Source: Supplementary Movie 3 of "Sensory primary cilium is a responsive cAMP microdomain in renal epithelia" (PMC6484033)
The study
The authors culture pig kidney epithelial cells (LL-CPK1), with or without knockdown of the vasopressin receptor V2R, and use live imaging to follow cAMP in single cilia and cell bodies under drugs or fluid flow.

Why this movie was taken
It tests forskolin, a direct activator of adenylyl cyclase (the enzyme that makes cAMP), in a V2R-knockdown cell. One living cell is seen from the side, with its cilium pointing up from the cell body. It expresses the cilia-targeted sensor 5HT6-mCherry-cADDis. Left panel: mCherry (red), the reference signal, not meant to respond to cAMP. Middle: 1/cADDis (green); cADDis dims as cAMP rises, so it is shown inverted and brighter means more cAMP. Right: mCherry/cADDis ratio, used as the cAMP readout, with a colour bar from black (low) through blue and green to yellow (high). Forskolin (5 µM) is added at 50 s. The printed clock runs from 0 to 440 s; stated capture rate 0.8 frames per second. No scale bar is visible in the frames supplied.

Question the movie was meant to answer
Does cAMP change after forskolin in a cell with reduced V2R and, if so, when and where, in the cilium, the cell body or both?

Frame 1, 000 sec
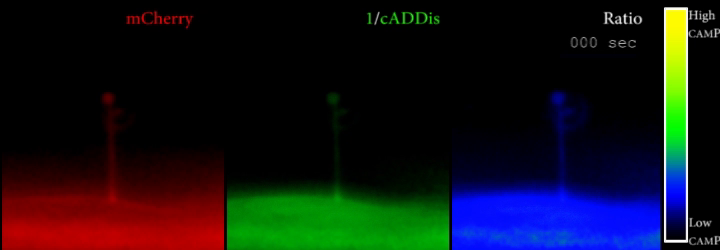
The kidney cell is at rest, with adenylyl cyclase making little cAMP and phosphodiesterases degrading it about as fast as it forms, so the mCherry/cADDis ratio sits near the low end of the scale in both compartments. The primary cilium rises from the apical surface as a single thin shaft with a swollen tip, where the sensor signal is stronger than along the shaft. The 5HT6 receptor sequence carries the sensor into the ciliary membrane, but mCherry also fills the cell body strongly, so both compartments can be followed.

In kidney epithelia, vasopressin normally binds V2R, which activates adenylyl cyclase through Gs; cAMP then acts through effectors such as PKA. The cilium has its own membrane and a gated base, so its cAMP may differ from that of the cytoplasm. Here V2R is knocked down, and forskolin at 50 s will bypass the receptor and drive the cyclase directly, testing whether the machinery downstream of it still works in each compartment.

The cell body reads slightly higher than the cilium, with patches higher still deeper down. The cilium is so thin and dim that this need not mean less cAMP there; each compartment's change from its own baseline is the safer measure.

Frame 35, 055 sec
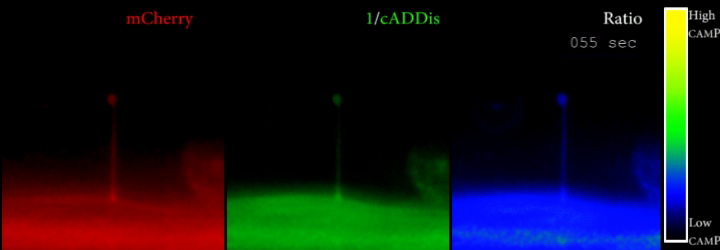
The cell holds its resting cAMP balance through the baseline, and five seconds after forskolin neither compartment has visibly responded: the mCherry/cADDis ratio stays low in cilium and cell body, with only flicker in the deeper patches. This silence is uninformative so far, because forskolin must still mix through the medium, cross the membrane and drive cyclase faster than phosphodiesterases remove the product. The steady baseline does make a later rise easier to attribute to the drug.

The cilium tilts by about 10 s and is upright again by 25 s, with no accompanying ratio change. Primary cilia generally lack the machinery for active beating, so this is probably a passive swing in moving fluid.

A rounded, sensor-bearing body now sits at the apical surface well to one side of the cilium. It may be a membrane bleb or a drifting cell fragment; its haze was already building before 50 s, which argues against forskolin as its cause, and its signal should not be read as a cAMP response.

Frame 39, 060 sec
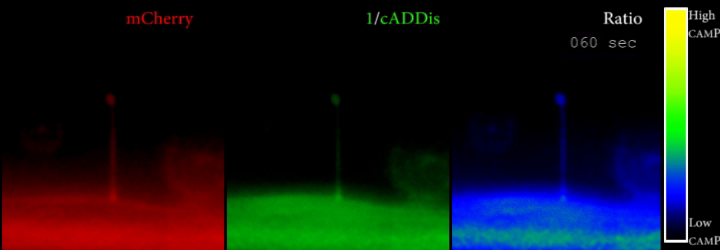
The cell has not yet shown a believable cAMP response about 10 s after forskolin. The mCherry/cADDis ratio in the cell body steps up by about a fifth, from the deeper cytoplasm to just beneath the apical surface, yet mCherry and 1/cADDis both stay within about 1% of their 55 s values. A true ratio cannot rise when neither of its components changes, so the step most likely comes from a change in how the ratio is displayed rather than from adenylyl cyclase. Silence at this stage remains plausible: forskolin must still reach the cyclase, and new cAMP must outpace phosphodiesterases before the sensor dims.

The cilium is equally quiet. Its tip and shaft keep their mCherry and 1/cADDis levels, and the higher-reading spot at its base overlaps cell-body signal that is displayed brighter too, so it is not evidence of cAMP entering the cilium.

The rounded body has shifted along the surface toward the cilium, which favours a drifting cell or fragment over a fixed bleb.

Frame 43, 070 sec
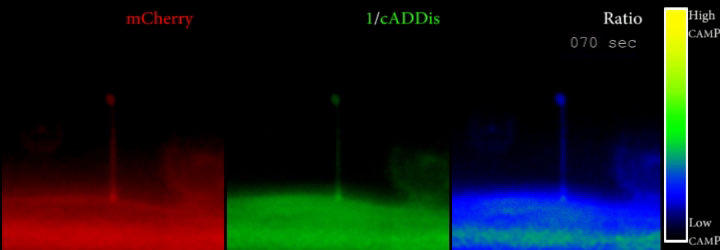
The cell gives no new information here: the image at 60 s is simply shown again under a 70 s clock reading, identical in the cell body, cilium and rounded body. Its unchanged mCherry/cADDis ratio is therefore not a plateau, and says nothing about whether phosphodiesterases are keeping pace with the cyclase.

What can be said is that, up to this image, neither compartment's 1/cADDis had risen above rest. The next independent image will bracket when cAMP begins to accumulate.

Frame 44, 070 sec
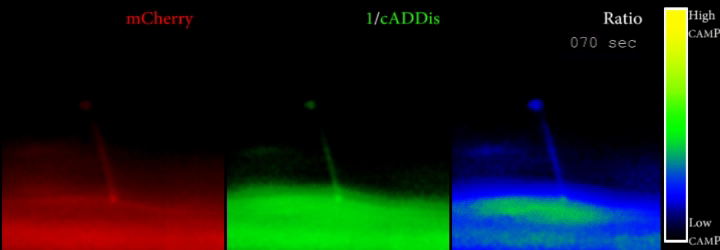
The cell now accumulates cAMP in both the cell body and the cilium, as expected if forskolin drives adenylyl cyclase directly despite V2R knockdown. In the cell body, 1/cADDis rises by about 40% while mCherry barely changes, the pattern expected when cADDis itself dims. The rise is similar beneath the apical surface and in deeper cytoplasm. The elongated zone that stands out in the mCherry/cADDis ratio was already slightly brighter in 1/cADDis at rest, so it probably reflects cell geometry or sensor distribution rather than a site of faster cAMP production.

The cilium responds in the same image. Its tip and lower shaft brighten in 1/cADDis although their mCherry falls as the cilium leans over. Lost focus should dim both signals, so posture does not explain this opposite change. The ciliary ratio rises only slightly because its display stays low in dim structures. The lean itself is probably passive, and the rounded body has gone, supporting a drifting object.

The previous independent image appeared at 60 s, so both rises begin within about one image interval, too coarse to order cilium and cell body. A display change in the 1/cADDis panel could inflate their size.

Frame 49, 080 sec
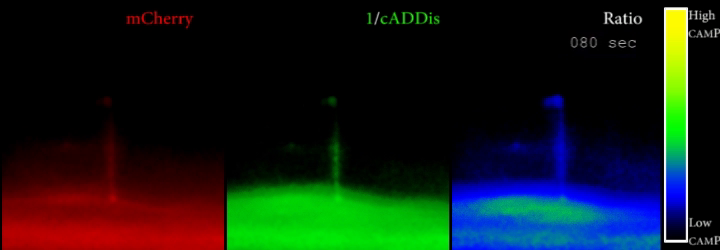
The cell body holds the cAMP it gained but has stopped accumulating it. 1/cADDis and mCherry are nearly steady, and the mCherry/cADDis ratio in the zone beneath the apical surface is level or marginally lower, with the same outline. cAMP production and phosphodiesterase breakdown are therefore probably close to balance at a higher level than at rest, perhaps with PKA-stimulated breakdown contributing. The tiny dip is too small to call a decline.

The cilium has swung back upright, again probably passively, and keeps its response. At the tip 1/cADDis stays above its resting level although mCherry remains about half its resting value; along the lower shaft 1/cADDis rises well above rest while mCherry only regains its former level. Persistence through a change of posture supports a real ciliary cAMP rise. Its tip looks doubled, as expected if it moved during or between the channel exposures, and 1/cADDis is patchy mid-shaft, so motion prevents reading any local pattern. The ratio stays near the low end because it is displayed low in so dim a structure.

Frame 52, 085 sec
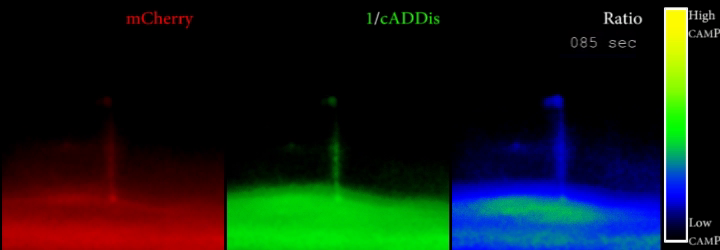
The cell cannot be assessed for a further change here, because the image shown at 80 s is repeated under an 85 s clock reading. The ciliary posture, the patchy 1/cADDis along the shaft and even the doubled tip are identical, which a living cilium that was swinging moments ago would not reproduce.

The steady mCherry/cADDis ratio is therefore no extra support for a balance between forskolin-driven cyclase and phosphodiesterases. The plateau suggested at 80 s, and the matching rise of 1/cADDis in cilium and cell body, need the next independent image to confirm them.

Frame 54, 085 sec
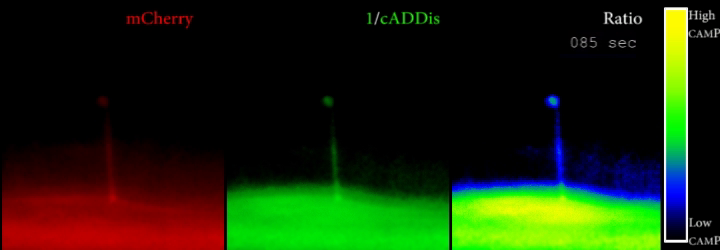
The cell body is still holding its raised cAMP rather than making a second surge. Its mCherry/cADDis ratio doubles, climbing toward the top of the scale beneath the apical surface and in deeper cytoplasm, but 1/cADDis and mCherry each change by only about 1% overall. A true ratio cannot double while its components stay still. The dim haze above the cell also reads lower while bright cytoplasm reads higher, so the ratio is most likely being displayed with a new contrast. The plateau suggested at 80 s therefore survives: cyclase output and phosphodiesterase breakdown remain near balance without needing normal V2R levels.

The cilium keeps its raised 1/cADDis as well. The tip brightens in both mCherry and 1/cADDis as its doubled image becomes one sharp spot, so steadier focus explains that gain, and its much higher ratio is mostly the new display. The lower shaft's 1/cADDis is somewhat lower but still about three times rest, at similar mCherry. From here on, ratio levels can be compared with each other, but not with those before this step.

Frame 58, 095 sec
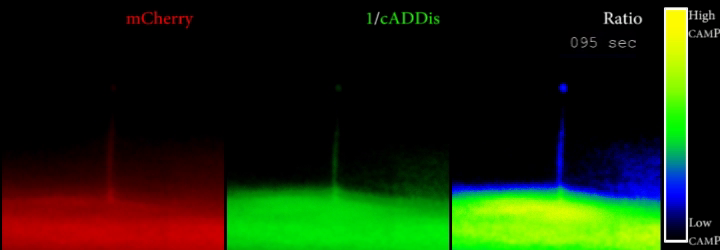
The cell body keeps its high cAMP at 45 s after forskolin, so cyclase output and phosphodiesterase breakdown are probably near balance. The mCherry/cADDis ratio beneath the apical surface and in deeper cytoplasm stays near the top of the scale, changing little in level or outline, and 1/cADDis is steady. This time the cilium has moved, so this is not a repeated image.

The ciliary tip's ratio drops back toward the low end. mCherry and 1/cADDis both fall there by more than half, and both fade along the upper shaft as the cilium straightens, so the tip has probably left focus rather than lost cAMP. The lower shaft roughly holds its ratio, and its 1/cADDis is still more than twice the resting level at similar mCherry, so the ciliary rise persists.

Haze thickens above the apical surface to one side of the cilium, probably out-of-focus material or another drifting body, not cAMP signalling.

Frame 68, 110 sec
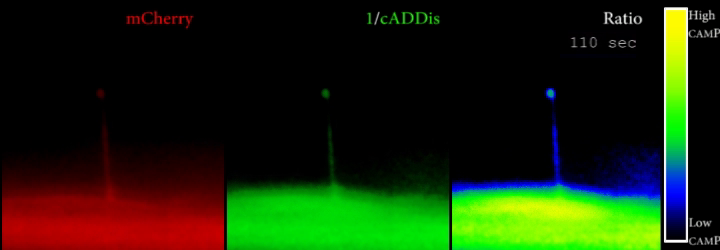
The cell body holds its high cAMP at 60 s after forskolin, with the mCherry/cADDis ratio and 1/cADDis steady beneath the apical surface and in deeper cytoplasm. Another interval without a clear rise strengthens the case that cyclase output and phosphodiesterase breakdown are near balance.

The ciliary tip climbs again, its ratio rising modestly by 100 s and more sharply by 110 s to a level well above the shaft. However, mCherry, which should not respond to cAMP, brightens there too as the cilium swings past upright to lean the other way. The tip is therefore probably returning to focus, supporting lost focus as the cause of its earlier drop. The shaft's ratio barely changes, so no further cAMP rise is evident along the whole cilium beyond the level it already reached.

The haze beside the cilium thins while the cell body stays high, further separating it from the cAMP response.

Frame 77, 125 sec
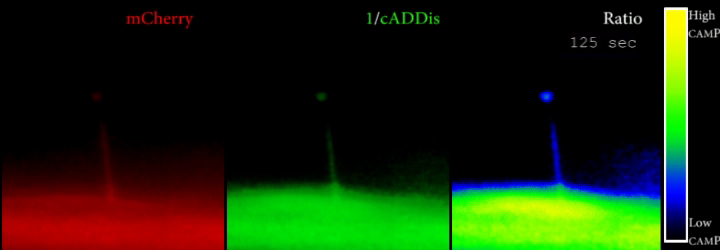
The cell body keeps its high cAMP at 75 s after forskolin, again with no clear rise. Cyclase output and phosphodiesterase breakdown are therefore probably near balance. The zone beneath the apical surface keeps its outline, and so does the deeper cytoplasm.

The ciliary tip holds its raised ratio until 120 s, then falls within about 5 s as the cilium leans further. A real cAMP loss should leave mCherry unchanged, but mCherry fades too, the tip spreads into a blurred spot and the shaft just below it vanishes, so the tip has probably left focus again. The lower shaft barely changes. At cAMP diffusion rates and cilium lengths reported elsewhere (PMC10226274), cAMP should even out along a cilium in under about a second, so a tip-only drop is hard to explain by breakdown, though local binding could slow this. Even in this blurred tip, 1/cADDis relative to mCherry is about twice its resting level, so the ciliary rise has not been lost with the focus.

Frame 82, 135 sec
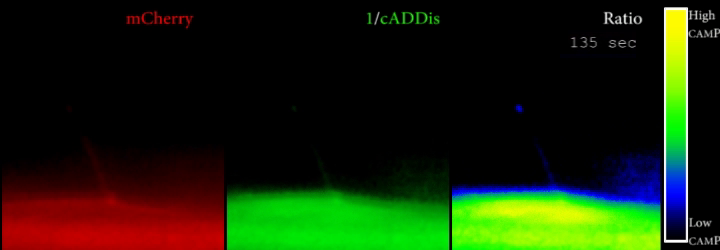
The cell body sustains its high cAMP at 85 s after forskolin, with the mCherry/cADDis ratio still near the top of the scale beneath the apical surface and little changed deeper down. Continued cyclase drive balanced by phosphodiesterases remains the simplest explanation.

The cilium leans further in the same direction, its tip sweeping far while its base stays anchored, as expected of a flexible shaft pushed by moving fluid. The cell itself also shifts slightly, so the fluid or the focus has been disturbed. Bending has been proposed to trigger signalling in renal cilia, although this is disputed, and nothing here shows it.

The ratio falls along the shaft as well as at the tip. However, mCherry and 1/cADDis fade together, which points to the cilium leaving focus rather than losing cAMP. A true ratio should largely cancel shared dimming, but the ratio displayed here largely follows brightness, so it drops whenever the cilium blurs. Such an image cannot measure ciliary cAMP, but does not contradict the rise seen in sharper ones.

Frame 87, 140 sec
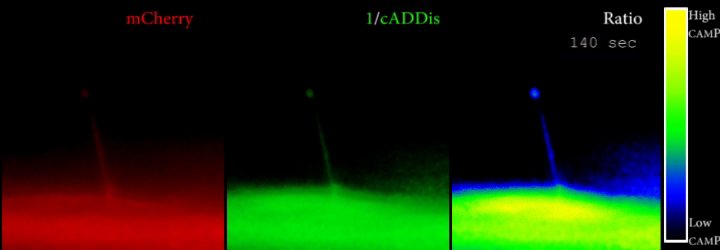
The cilium springs partway back toward upright within about 5 s while its base stays anchored, as expected of an elastic shaft when the passing fluid eases. The mCherry/cADDis ratio recovers along the shaft and most at the tip, though both stay well below the cell body. Recovery this fast, coupled to posture, supports lost focus rather than cAMP breakdown as the cause of the previous drop. At the tip, mCherry returns as well. Along the shaft, 1/cADDis gains more than mCherry, which would fit some extra ciliary cAMP, but so faint a signal in a moving shaft could mislead.

The ciliary base now forms a small peak of mid-scale ratio. cAMP could be entering the cilium there, but cell-body signal overlaps, and the peak does not extend up the shaft.

The cell body remains near the top of the scale, so cyclase and phosphodiesterases still appear near balance. The haze beside the cilium thickens again independently.

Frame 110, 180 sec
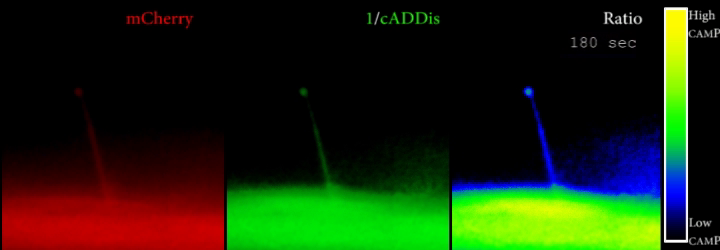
The cell holds its cAMP response while the cilium settles into a steadier posture, with only a slight further lean. The mCherry/cADDis ratio climbs modestly along the shaft. The tip rises more by 160 s, wavers, and stays raised at 180 s. Along the lower shaft 1/cADDis gains more than mCherry, which would fit a little more ciliary cAMP, but mCherry also recovers and the shaft becomes continuous up to the tip, so better focus explains at least part of it. At the tip, 1/cADDis relative to mCherry barely changes, so most of that gain is focus.

The cell body's peak zone beneath the apical surface fades and shrinks by 150 s in one step, then edges slightly upward again to 180 s, while deeper cytoplasm changes little. The step returns the zone to about its 125 s level, and 1/cADDis falls only about 3%. It follows the shift of the cell and cilium around 135 to 140 s, so a brief focus or posture effect is likelier than phosphodiesterases outpacing cyclase. The raised spot at the ciliary base does not spread upward, so no cAMP entry from the cell body is visible.

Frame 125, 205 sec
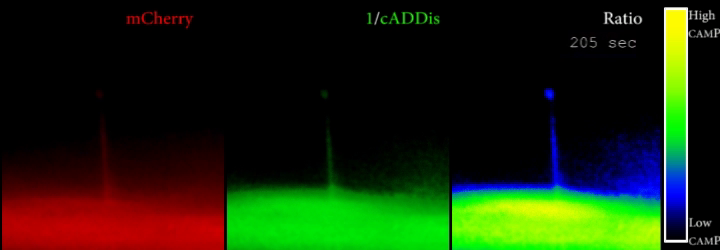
The cell body holds its elevated cAMP from 130 to 155 s after forskolin, with cyclase and phosphodiesterases again near balance. The mCherry/cADDis ratio beneath the apical surface and in deeper cytoplasm changes little, and 1/cADDis stays level, so there is no sign that breakdown has overtaken production.

The cilium swings back to nearly upright, mostly after 190 s, pivoting at its anchored base and probably moved passively by fluid. Its lower shaft keeps nearly the ratio reached by 180 s throughout the swing, which fits a lasting ciliary cAMP rise better than a chance of posture does. The tip instead dips at 190 s, recovers by 195 s and falls again at 205 s, when mCherry also fades and the shaft just below it disappears. That points to lost focus rather than cAMP turnover at the tip. Several neighbouring images are repeats, leaving few independent readings. No rise spreads up from the ciliary base.

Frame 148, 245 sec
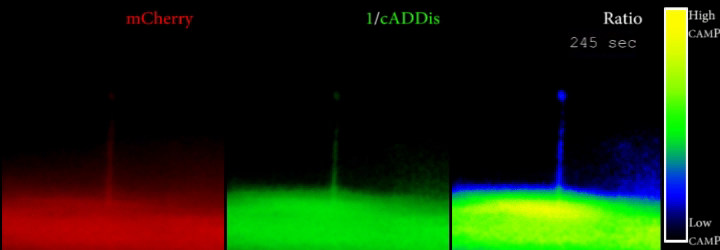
The cell body sustains its raised cAMP from 155 to 195 s after forskolin. The mCherry/cADDis ratio beneath the apical surface and in deeper cytoplasm is nearly level, with at most a slight narrowing of the peak zone. Cyclase therefore seems to remain active, with phosphodiesterases removing cAMP about as fast as it forms. Continued drive would fit forskolin acting directly on the enzyme, since it needs no receptor that could desensitise.

The cilium rocks gently around upright, ending with a slight lean to the other side. Its lower shaft keeps the same modest ratio throughout, which supports a small, stable ciliary elevation but shows no further gain. The tip brightens at 210 and 225 s, then falls back by 230 s, while the uppermost shaft fades by the end. These reversals without a trend fit changing focus better than pulses of cAMP. The small peak at the ciliary base flattens as the cilium tilts, so its earlier prominence probably owed something to posture or overlap, weakening it as evidence of cAMP entry.

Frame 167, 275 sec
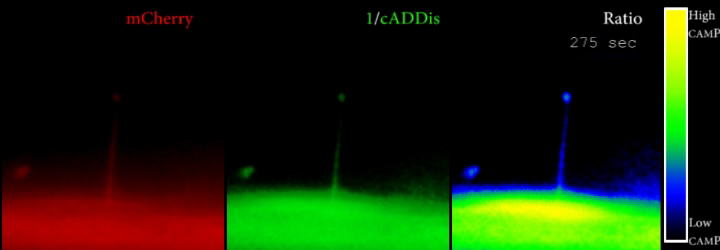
The cell body sustains its raised cAMP from 195 to 225 s after forskolin, so adenylyl cyclase and phosphodiesterases still appear balanced. The mCherry/cADDis ratio stays level in deeper cytoplasm. The peak zone beneath the apical surface dips at 270 s and then reads its brightest and widest at 275 s, but 1/cADDis there moves by only about 3%, so this brief swing is too small and quick to call a new rise.

The cilium rocks one way by 265 s, then back past upright by 275 s, while its lower shaft keeps roughly the same modest ratio. The tip dips at 265 s, then jumps at 270 s to a clearly higher ratio and eases slightly. mCherry more than doubles there too, so refocusing probably explains most of the jump.

A sensor-bearing body, probably a drifting cell fragment, appears above the apical surface at 270 s. By 275 s it has shifted in the same direction as the cilium, supporting passive bending in moving fluid. Its ratio falls as it changes shape and blurs, a reminder that small objects can change ratio within seconds without clear evidence of cAMP signalling.

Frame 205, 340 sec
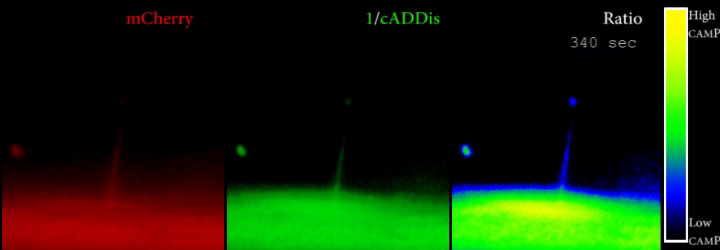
The cell body still holds cAMP well above rest at 290 s after forskolin, but its mCherry/cADDis ratio eases: the peak zone beneath the apical surface fades, mainly in one step between 305 and 315 s, while deeper cytoplasm falls only slightly. 1/cADDis beneath the surface falls by about 3% at that step while mCherry there hardly changes, so phosphodiesterases may be slightly outpacing cyclase. Deeper 1/cADDis is unmoved, so a small focus shift is just as likely. mCherry had dimmed by about 4% one image earlier, too soon for reference bleaching to explain the step.

The cilium straightens by 285 s, then leans again by 340 s. Its tip loses the 270 s gain, nearly vanishing at 305 s and only partly recovering, with mCherry following, so the tip is leaving focus. The lower shaft keeps its modest ratio even as the cell body eases, so the ciliary elevation is lasting. The ciliary base peak flattens before the new lean, so posture alone does not explain it.

A drifting sensor-bearing body sharpens to a mid-scale ratio by 325 s, blurs and dims at 330 s, and is sharp again by 340 s. Small size alone therefore does not force a low ratio, but focus strongly affects it.

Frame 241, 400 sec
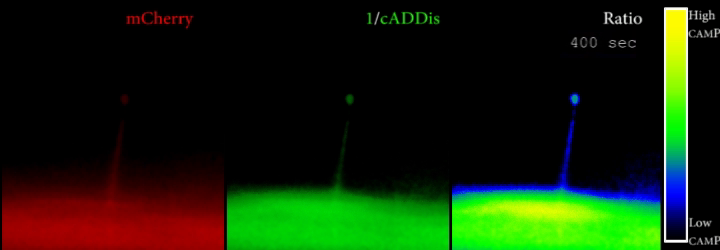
The cilium's tip returns to a mid-scale reading, while the cell body keeps its raised cAMP at 350 s after forskolin. The tip's mCherry/cADDis ratio is little changed at 350 s, climbs through about 360 s to mid-scale by about 370 s, and then holds to 400 s. It stays high as the cilium leans further and then straightens. The tip is also far higher at 400 s than at 340 s, although the visible tilt is similar, so sideways posture alone does not explain it.

mCherry at the tip about doubles over the same time and the tip enlarges, so refocusing, or sensor gathering at the tip, explains most of the climb. 1/cADDis nevertheless gains somewhat more than mCherry, leaving room for a small further rise in tip cAMP. The lower shaft keeps its modest ratio and only its upper part reappears, whereas freely diffusing cAMP should raise both. No rise spreads up from the base.

The peak zone beneath the apical surface shrinks only slightly and deeper cytoplasm stays nearly level, so cyclase and phosphodiesterases remain close to balance. The drifting body is gone by 350 s, before the tip rises, so it is not the source of that signal.

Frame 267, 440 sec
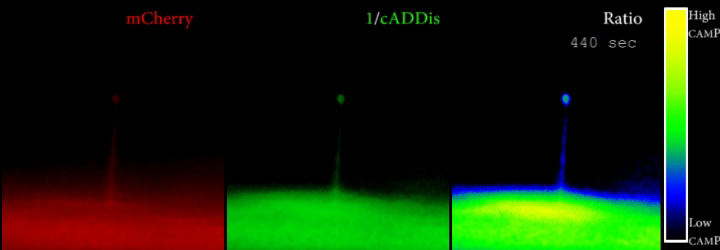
The cell body ends the movie still holding cAMP well above rest, 390 s after forskolin. 1/cADDis and the mCherry/cADDis ratio are nearly level in the peak zone and deeper cytoplasm, so phosphodiesterases have not returned it to baseline and adenylyl cyclase is probably still active.

The cilium's tip falls sharply by 405 s, recovers by 420 to 425 s, collapses at 435 s as the cilium straightens, and is back at mid-scale by 440 s. mCherry fades and returns with it, and the upper shaft vanishes at 435 s, so motion and focus explain these swings better than cAMP turnover. When sharp again at 440 s, the tip has about a third less mCherry than at rest but clearly more 1/cADDis, which refocusing cannot produce. The lower shaft keeps its low, steady ratio, with 1/cADDis also still above rest.

Forskolin is therefore followed by a lasting cAMP rise in the cell body, and probably in the cilium too, despite V2R knockdown, as expected if cyclase still works downstream of the receptor. The size of the ciliary rise remains uncertain.

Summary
In kidney epithelia, V2R normally drives adenylyl cyclase through Gs, and phosphodiesterases degrade the cAMP. Forskolin bypasses V2R. The cell rested until forskolin at 50 s and had not clearly responded in the 60 s image. By the next independent image, at about 70 s, 1/cADDis had risen about 40% throughout the visible cell body while mCherry hardly changed, and it had risen in the cilium while ciliary mCherry fell. The cell body then stayed near that level to 440 s, with slight easing around 305 to 315 s, so cyclase output and phosphodiesterase breakdown were probably near balance. The mCherry/cADDis ratio also stepped up at 60 and 85 s, but neither channel changed to match, so those steps are most likely display changes rather than stages of the response. The cilium rocked on its anchored base. Its lower shaft kept a raised 1/cADDis, while its tip fluctuated with focus and ended at mid-scale.

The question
The movie answers yes for the cell body and probably yes for the cilium. In the cell body, 1/cADDis rises and persists at 70, 125 and 440 s while mCherry does not brighten to match. In the cilium, 1/cADDis rises in tip and lower shaft in the same image, although mCherry there is lower; relative to mCherry the tip stays at about twice its resting level in well-focused images. Refocusing cannot explain opposite changes in the two signals. Images come about 8 s apart, so which compartment responds first is unknown. The ratio display follows brightness and changes scale, so it cannot size either response or compare the compartments. A hidden display change in 1/cADDis, or bleaching of cADDis, could still inflate the rise. The companion forskolin movie without V2R knockdown also shows 1/cADDis rising in cilium and cell body within about 10 s of the drug, but single cells without a vehicle control cannot show what knockdown changes.

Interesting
First, the ratio reads highest in a lasting zone beneath the apical surface. That zone was already slightly brighter in 1/cADDis at rest, and deeper cytoplasm rises by a similar proportion. It therefore probably reflects cell thickness, the nucleus or sensor distribution rather than local cyclase activity. Confidence is moderate. Confocal imaging with a nuclear marker and a cAMP-insensitive sensor would test this.

Second, cilium and cell body respond together. cAMP may be made in the cilium, or enter from the cell body: reported diffusion rates would let it cross a cilium faster than these images could follow (PMC10226274), and no gradient from the base is visible. In kidney collecting-duct cells, forskolin also raises ciliary cAMP measured with this sensor (PMC9346484). Faster imaging, or cyclase confined to one compartment, would separate the routes.

Third, the cilium bends repeatedly without matching cAMP changes in the cell body. The bending is probably passive, and such movement may be too weak to alter cAMP, though forskolin could mask an effect. Confidence is moderate. Controlled deflection without forskolin, with calcium and cAMP imaged together, would test it.

